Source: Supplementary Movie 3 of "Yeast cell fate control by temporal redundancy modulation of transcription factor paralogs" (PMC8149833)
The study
The authors film fluorescently tagged Msn2 and Msn4, two related general stress regulators of budding yeast (Saccharomyces cerevisiae) already known to move between cytoplasm and nucleus under stress. They follow single cells under different stresses, and also examine the equivalent proteins in related yeasts.

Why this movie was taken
Kluyveromyces lactis is a reference species whose lineage split off before the whole-genome duplication that produced the Msn2/Msn4 pair, so it has a single ortholog, KLLA0F26961g. Here this protein is tagged with CFP at its own gene, and cells are under glucose limitation (0.01% glucose). One panel, one grey-scale fluorescence channel: brightness reports the tagged protein. There is no separate nuclear marker. The movie lasts 300 min in 151 frames, about 2 min apart (100× objective). Scale bar 2 µm; no clock is printed. Whether the first frames precede the glucose change is not stated.

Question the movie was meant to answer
Where in the cell is the K. lactis protein during low-glucose stress, and does its distribution change over time or stay the same?

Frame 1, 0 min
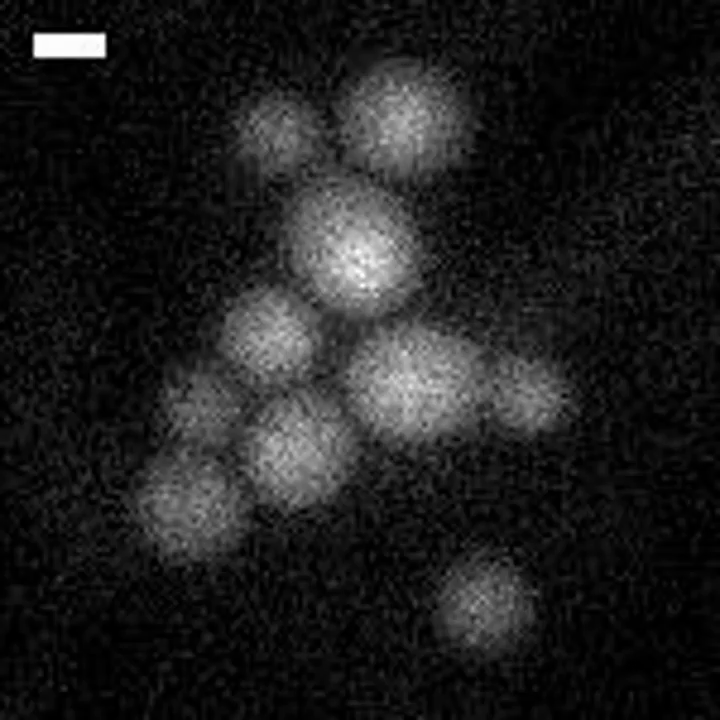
These budding yeast cells (*K. lactis*) carry a single Msn2/Msn4-type regulator, tagged with CFP at its own gene, so brightness reports its natural abundance and location. In *S. cerevisiae*, glucose-fed protein kinase A phosphorylates Msn2, which blocks its import and promotes its export [PMC5376668]. When glucose falls, PKA activity drops, Msn2 enters the nucleus and switches on stress genes through STRE promoter elements; renewed phosphorylation returns it to the cytoplasm, sometimes in repeated pulses. Whether the K. lactis protein, only 24% identical to Msn2 [PMC8317464], obeys the same switch is what 0.01% glucose will test. This species is mainly respiratory [PMC8776025], so it may sense scarcity differently.

At this moment the protein is spread through most of the cell body in most of the ten bodies, which fits a largely cytoplasmic or evenly shared pool. Two cells stand out. The large cell just below the top pair concentrates the protein in a broad off-centre region, and the lone cell away from the cluster has a compact bright centre; both are probably partial nuclear accumulation. Without a nuclear marker, cell thickness or exclusion from a vacuole could contribute. Cells also differ in total signal, so expression or focus varies. Because the timing of the glucose change is unknown, this may not be an unstressed baseline.

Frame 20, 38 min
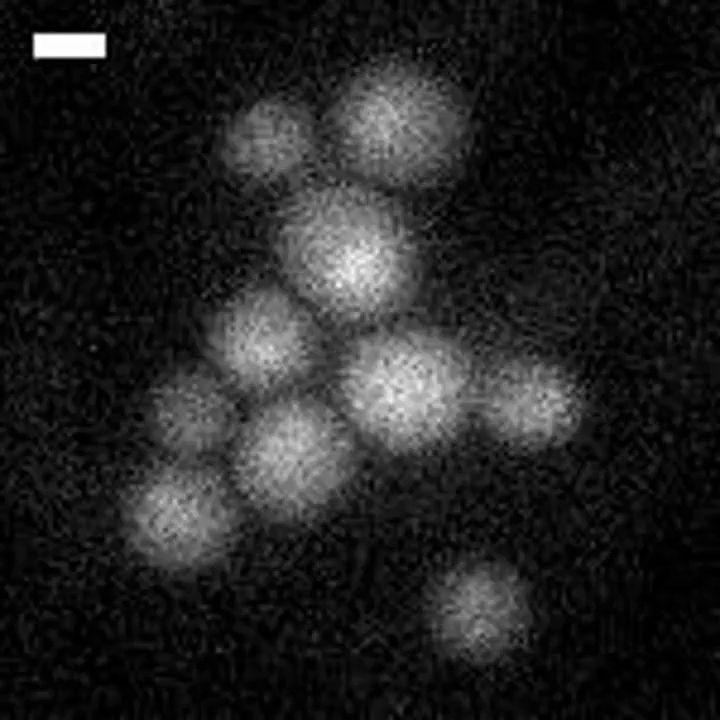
The cells are already redistributing the regulator one by one, while the population makes no shared move. The lone cell disperses its compact centre by about 8 to 12 min and carries the protein evenly until about 32 min. If that centre was the nucleus, export overtook import there within minutes, the speed Msn2 can show in *S. cerevisiae*. The large cell below the top pair does the opposite: its off-centre pool tightens from about 12 min and is still compact at 38 min. A large vacuole pushing the protein aside could mimic a steady pool, but hardly the lone cell's quick loss. Most other cells carry the protein throughout, so a strong, synchronous entry is absent.

The small cell beside the large central one, probably its bud or recent daughter, enlarges and moves away from its partner, and its signal rises by about a third. The other dim cells brighten more gently, by about a fifth. Growth therefore continues in low glucose, and the regulator is probably being made faster than it is lost, though thicker cells also look brighter. Low glucose has not arrested every cell.

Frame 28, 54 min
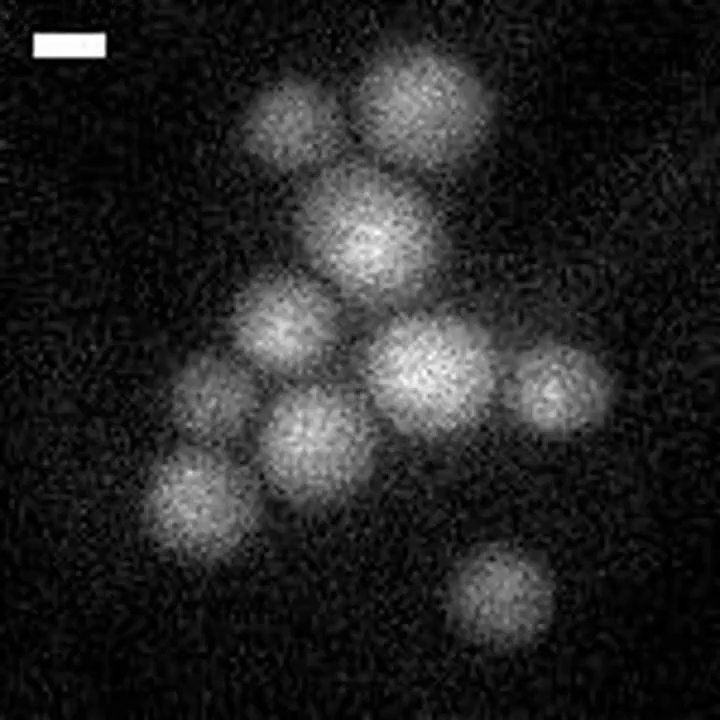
One cell is releasing its concentrated pool of the regulator while others are gathering theirs. In the large cell just below the top pair, the off-centre accumulation stays compact until about 46 min, weakens by 48 min and is largely spread out by 52 min, leaving only a faint, broad central enrichment at 54 min.

If that region was the nucleus, export probably came to exceed import within a few minutes, as when PKA rephosphorylates Msn2 in *S. cerevisiae*. Nuclear degradation, or movement of the nucleus out of focus, could also contribute. A general focus change is unlikely, because other cells move the other way: the lone cell rebuilds a compact centre from about 40 min and holds it to about 52 min, and the smaller neighbour just below the large cell tightens its centre from about 48 min.

This loss argues against a fixed vacuolar displacement and favours reversible nuclear enrichment. The cells are out of step, so each seems to cross the balance between import and export on its own schedule rather than obeying one shared signal. Between episodes, most cells carry the protein throughout.

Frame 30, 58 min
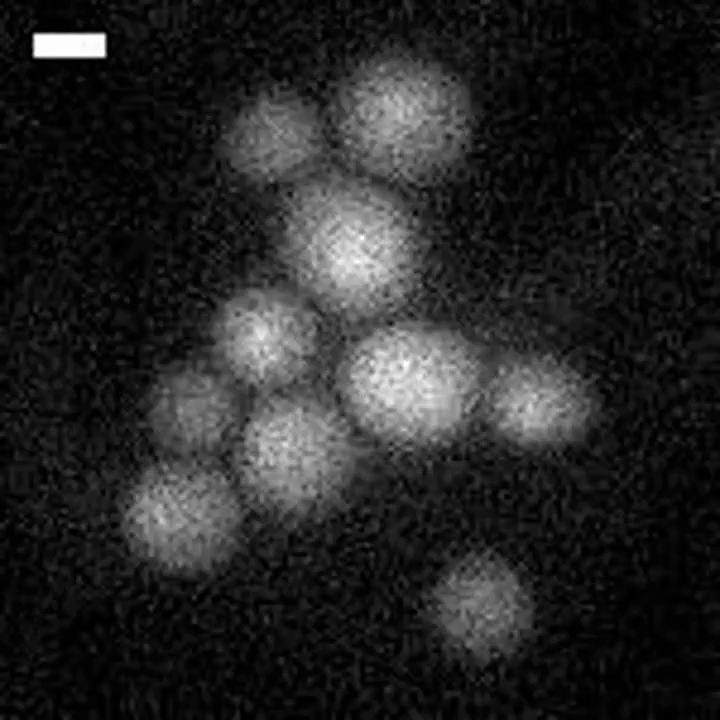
The cells are at different points of their own cycles of gathering and releasing the regulator, with no shared move. The large cell that lost its compact pool has not rebuilt it: its protein is fairly even at 56 min and only broadly brighter near the centre at 58 min, a gain no larger than the variation between neighbouring frames.

The smaller cell just below it now holds a compact bright centre, clear at 56 and 58 min after tightening since about 48 min. This is probably partial nuclear enrichment, because it persists over many frames and exceeds what noise alone would give there; its outline is blurred, so a small focus change could add to it. The lowest cell of the left-hand group also carries more protein on one side. The lone cell's recent centre is meanwhile fading.

If these regions are nuclei, one cell exports while its neighbour imports. That points to fluctuations in each cell's own PKA or phosphatase activity rather than to the common supply of glucose.

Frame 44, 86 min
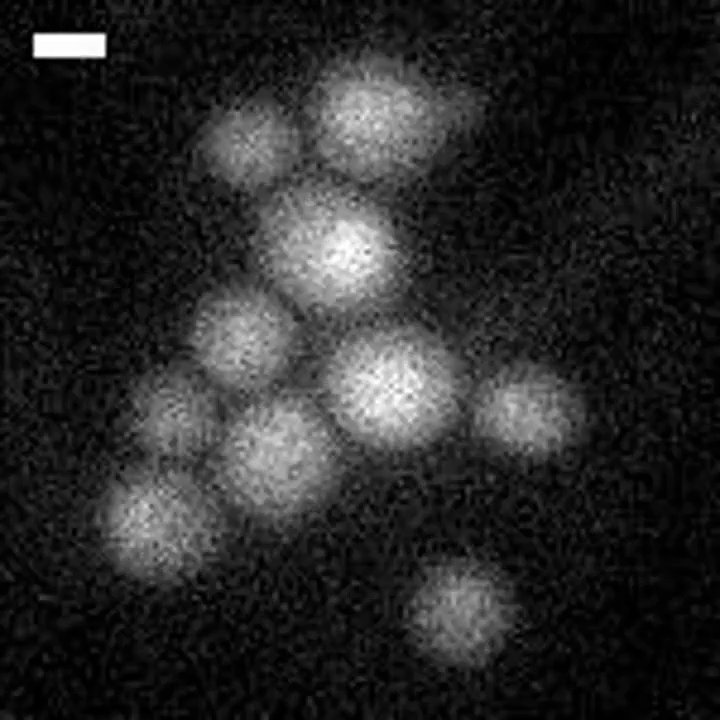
The large cell below the top pair is concentrating the regulator again, so its earlier loss was reversible. The pool stays spread until about 64 min, gathers in the lower half by 68 to 72 min, and by 80 to 86 min is bright, compact and on one side while protein remains in the rest of the cell. If this is the nucleus, import regained the advantage within about 10 min, perhaps through a local drop in PKA activity. The region shifts within the cell as it sharpens, so nuclear movement or a reshaped vacuole could contribute.

Other cells follow their own timing. The smaller neighbour keeps its compact centre until about 76 min and then evens out. The small cell of the top pair forms a bright patch from about 68 min that fades after 84 min. The lowest left-hand cell keeps an off-centre patch through this period. Several cells can therefore gather and release the protein, each for some 10 to 30 min, which fits unsynchronised pulses better than one shared response.

The large cell at the top is budding, with a small, dim projection emerging from about 76 min and distinct by 86 min. Its own signal has also risen by about a fifth since 40 min, so growth and probably synthesis of the regulator continue in low glucose.

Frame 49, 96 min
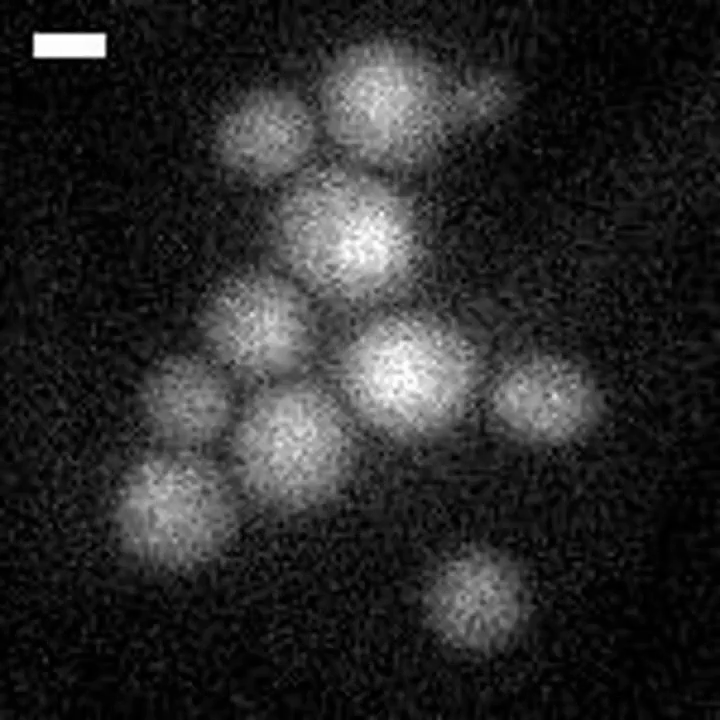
The large cell below the top pair is holding its regained pool of the regulator rather than releasing it in a quick pulse. Its off-centre concentration persists in every frame from 86 to 96 min, though it looks somewhat looser by 94 to 96 min and its centre wanders a little. If this is the nucleus, import and export are now roughly balanced at a partly nuclear level, since plenty of protein remains in the rest of the cell; the slight loosening is too close to frame-to-frame noise to call export. The neighbouring cells still carry the protein throughout, so no shared response has begun.

The top cell's projection has enlarged and extended outward, which strengthens the reading of a growing bud. It already contains the regulator, probably by cytoplasmic flow through the bud neck, and its dimness is expected from its small depth. The mother thus keeps investing in growth despite scarce glucose, with no obvious nuclear pool of its regulator.

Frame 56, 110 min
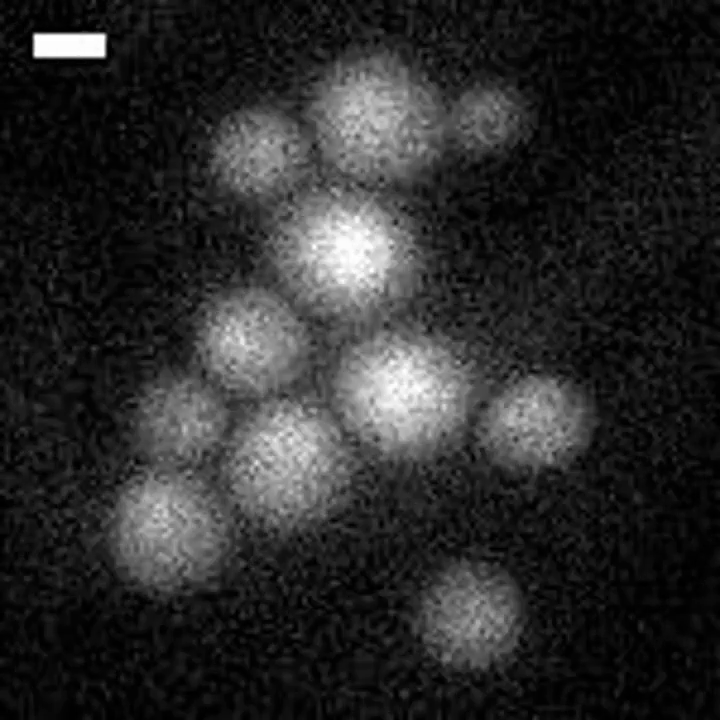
The large cell below the top pair has now kept its regulator concentrated for about 40 min, since about 70 min, so this is a sustained state rather than a brief pulse. The pool stays on one side through about 106 min, then lies nearer the cell's middle at 108 and 110 min, where it looks slightly brighter. If it is the nucleus, the nucleus has probably moved inward while import continues to match or slightly exceed export. A shrinking or shifting vacuole, or a rolling cell, could recentre the protein too, and the brightening rests on too few frames to count as new import.

The smaller neighbour below it shows the opposite state: its protein is even from about 100 to 108 min, with no compact centre. The same regulator under the same glucose is thus held differently in two touching cells.

The top cell's bud has grown from a faint projection into a rounded body, with dimmer signal at the neck. It carries the regulator diffusely, like its mother. Separation cannot be judged without a membrane or septum marker. Nearly two hours of recording still show no shared nuclear response.

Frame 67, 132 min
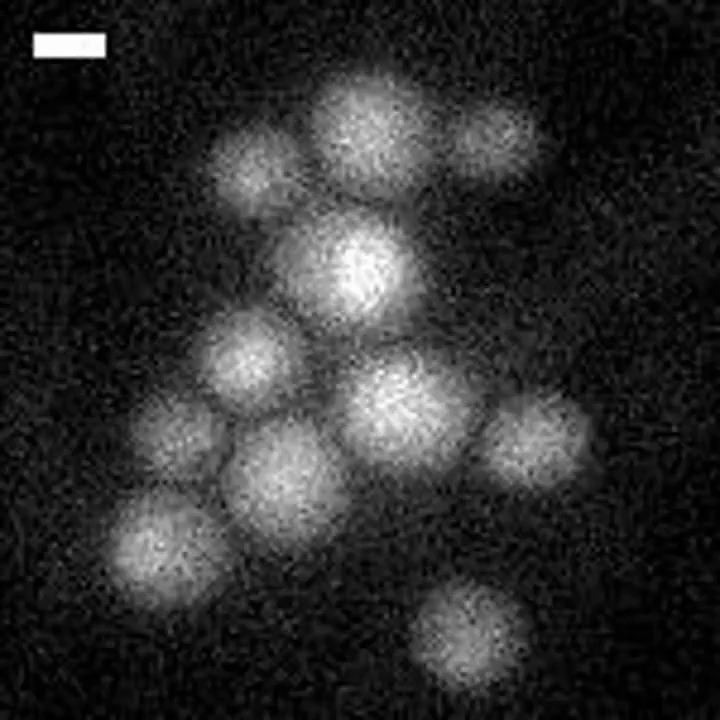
The smaller neighbour below the large cell makes the clearest pulse of this interval. Its protein, even at 108 min, gathers into a compact bright centre from about 110 min, peaks near 116 min, and spreads again by 122 to 124 min. A second, looser patch follows from about 128 to 132 min elsewhere in the cell. If this is the nucleus, import briefly outran export for about 10 min and then lost the advantage, much like a Msn2 pulse in *S. cerevisiae*. The change of place suggests that the nucleus moved or the cell rolled. The rise is well above the noise, which strengthens the case for pulsing in this cell.

The small cell of the top pair also brightens at its centre, gradually from about 116 min to a maximum near 132 min. The large cell below the top pair meanwhile holds its pool with only small changes in tightness and is compact on one side at 132 min. Three nearby cells in three different phases argue against a shared signal or a focus change; each probably sits near a threshold of PKA activity.

The top cell's bud has enlarged a little further, so growth continues.

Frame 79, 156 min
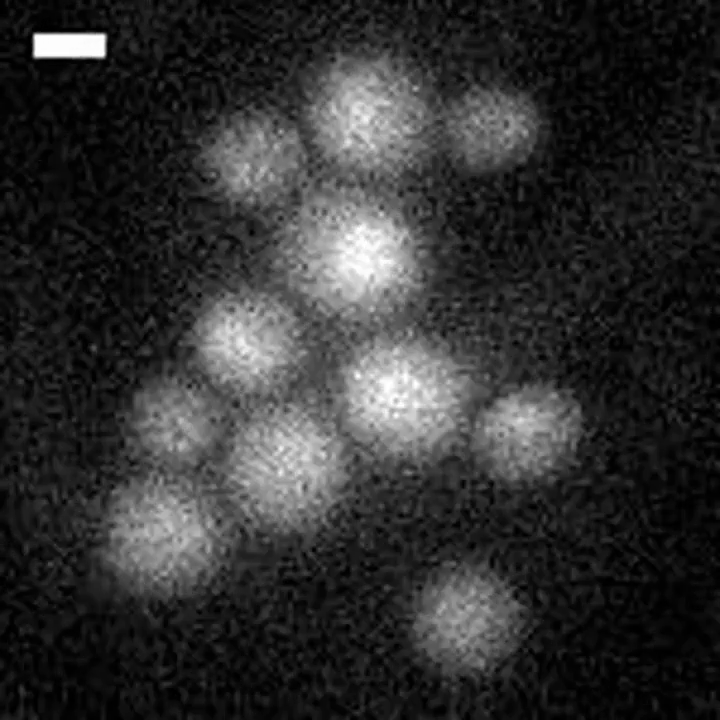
The cells continue to gather and release the regulator out of step. The small cell of the top pair disperses the bright centre it held at 132 min and is nearly even by 144 min. The smaller neighbour below the large cell loses its patch by about 140 to 144 min and forms a weaker one on one side at 148 to 156 min. The lowest left-hand cell keeps an off-centre patch to about 146 min and then evens out. If these patches are nuclei, enrichment is partial and lasts some 10 to 30 min at a time.

The large cell below the top pair stays in its concentrated state: its pool is compact at 132 min, broadens by 144 to 148 min, then tightens through 152 to 156 min on the same side. Import has therefore probably matched or exceeded export there for about 85 min, with modest drift; a slight vertical movement of the nucleus would look similar. Substantial protein remains outside the pool.

Prolonged scarcity still has not recruited a shared response. The top cell's bud barely enlarges, so its growth has probably slowed, although separation cannot be judged.

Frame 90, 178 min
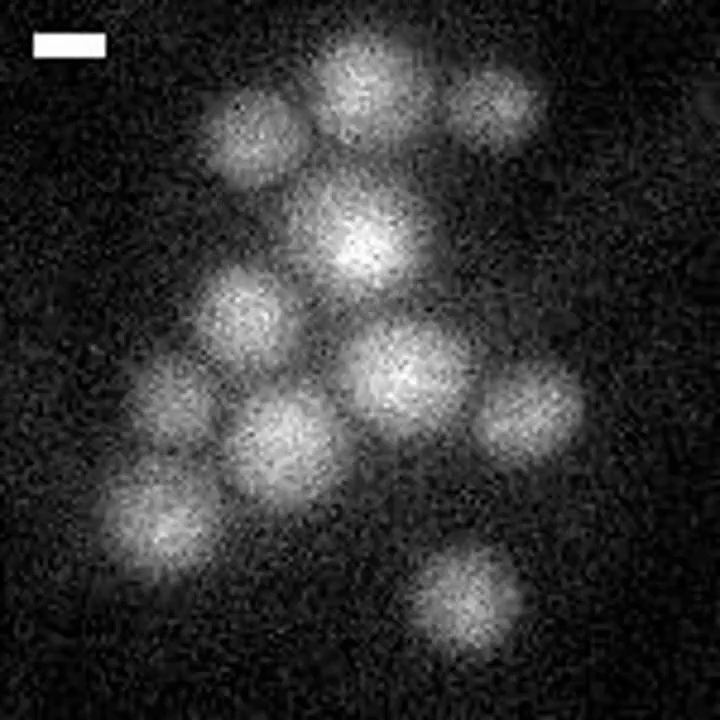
The large cell below the top pair is the only one with a long, unbroken concentration of the regulator. Its pool stays compact and has lasted about 110 min since about 70 min, moving only from one side toward the lower part of the cell by 174 to 178 min. If this is the nucleus, import still matches or exceeds export and the nucleus has probably shifted slightly; a rolling cell or a reshaped vacuole would look similar. Such persistence differs from the short, repeated nuclear pulses Msn2 can show in *S. cerevisiae*.

Other cells show briefer, weaker changes. The lowest left-hand cell gathers a modest patch from about 170 min, now on a different side from the one it held near 140 min. The smaller neighbour's patch softens after about 160 min. Both changes are small, but their differing timing continues the pattern of independent episodes.

Three hours of recording reveal no shared relocation. The top cell's bud shows no clear enlargement, consistent with slowed or finished growth.

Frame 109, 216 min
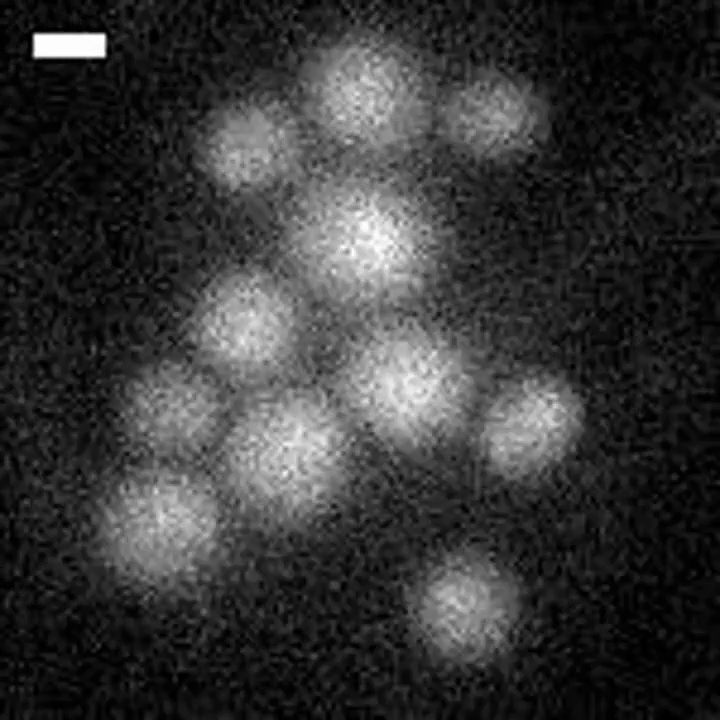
The lone cell makes a pulse of its own while the large cell loosens its pool. The lone cell's protein gathers into a compact bright centre from about 182 min, peaks near 186 min and spreads again after about 194 min. Because this cell touches no other, scattered light from neighbours cannot explain the change. If it is the nucleus, import exceeded export for about 10 min.

The large cell below the top pair holds its regulator less tightly, without emptying the pool as it did around 52 min. The pool broadens at 184 to 188 min, is compact again nearer the cell's middle at 190 to 196 min, then stays looser from 200 to 216 min, with a bright centre remaining. If this is the nucleus, export may have gained on import while enrichment remained partial. Haze is growing around the crowded cells, which lowers contrast there, but the lone cell's edge stays as sharp as at the start, so a general loss of focus is unlikely.

The lowest left-hand cell's patch fades after about 188 min and briefly returns near 208 min. There is still no shared import after more than three and a half hours. The top cell's bud shows no clear further growth.

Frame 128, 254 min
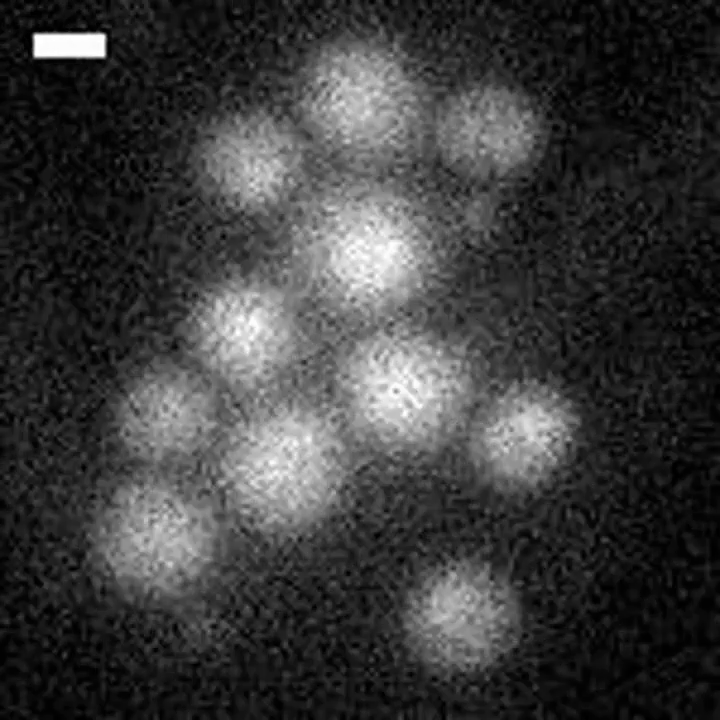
Two cells are gathering the regulator at about the same time, though by different routes. The small cell of the top pair gathers its protein within a few minutes: its centre turns compact and bright from about 232 min, peaks near 236 min, and stays raised to 254 min. The large cell below the top pair tightens its pool more slowly, broad through about 236 min and brighter and more compact from 240 to 254 min. If these regions are nuclei, import has overtaken export in both. The smaller neighbour below also keeps a brighter centre from about 234 min. The near coincidence could hint at a shared cue, but other cells do not join, so chance overlap is as likely.

New growth is starting too. A faint body appears below the lowest left-hand cell by about 230 to 236 min and brightens slowly. Another becomes visible by about 244 to 248 min, between the large cell and the small dim cell that grew as the top cell's bud. These are probably young buds carrying little regulator in their small volume. The second one's mother is uncertain; if it is the large cell, a sustained concentrated pool does not prevent budding.

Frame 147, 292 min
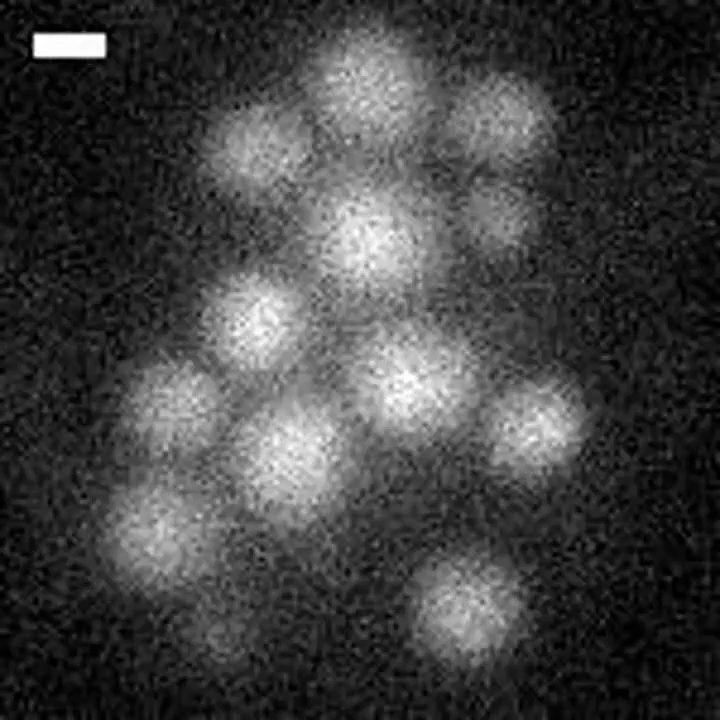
Two cells are building new buds, and the regulator fills each bud without a visible nuclear pool. The body beneath the small dim cell beside the top cell is faint until 260 min, distinct by 272 min and about 2 µm across at 292 min. This progressive growth makes a mere focus change unlikely. The dim cell is the likelier mother, because the bud lies closer to it and its centre moves away from it as it enlarges, while its distance from the large cell hardly changes. The bud below the lowest left-hand cell grows more faintly, probably lying partly out of focus.

The other cells keep exchanging the regulator between gathered and spread states. The small cell of the top pair has a second bright centre near 264 min and then spreads its protein by about 272 min. The lone cell tightens its centre from about 256 to 266 min. The large cell below the top pair loosens its pool from about 276 to 280 min, keeping only a broad bright centre, while its smaller neighbour keeps a bright one. If these regions are nuclei, export gained in two cells as another still held protein in. After nearly five hours, low glucose has neither driven a sustained, shared nuclear import nor stopped budding.

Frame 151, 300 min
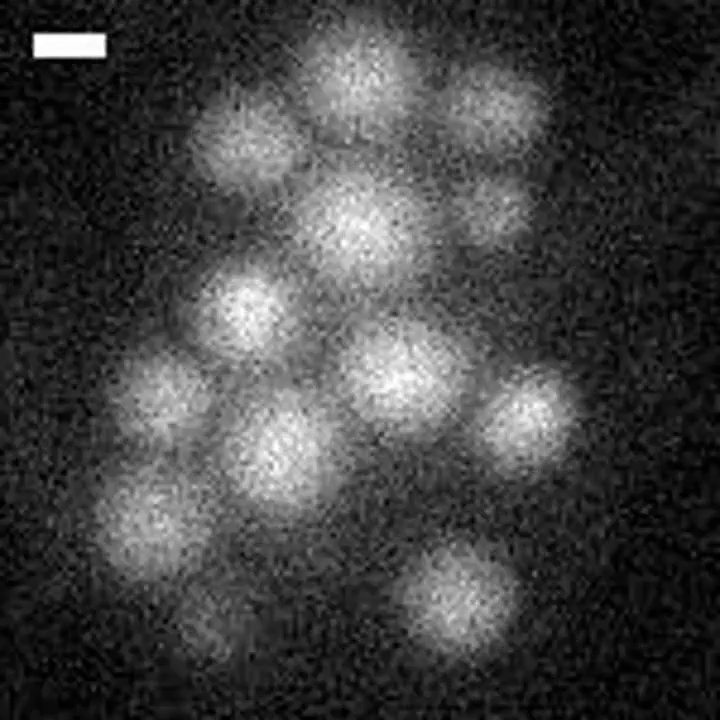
The cells end the recording with most of the regulator shared across the cell body, and no new strong gathering or release occurs in these last eight minutes. The large cell below the top pair keeps a broad bright centre without a compact pool. Its smaller neighbour's centre stays bright, and the daughter beside the large central cell also looks concentrated on one side. Both buds carry the regulator diffusely, with no clear further growth over so short a time.

Across five hours, the distribution has not been static. Several cells gathered the protein into a compact region for some 10 to 30 min and released it again, each on its own schedule, and one held it for hours. If these regions are nuclei, the K. lactis protein pulses as Msn2 does in *S. cerevisiae*, but weakly and without a shared opening response. In *S. cerevisiae*, partial PKA inhibition is enough to make Msn2 move in and out [PMC5376668]; 0.01% glucose may leave K. lactis cells in such an intermediate state, perhaps because respiration sustains some PKA signalling. A shared entry completed before filming began cannot be excluded without a nuclear marker and a known stress start.

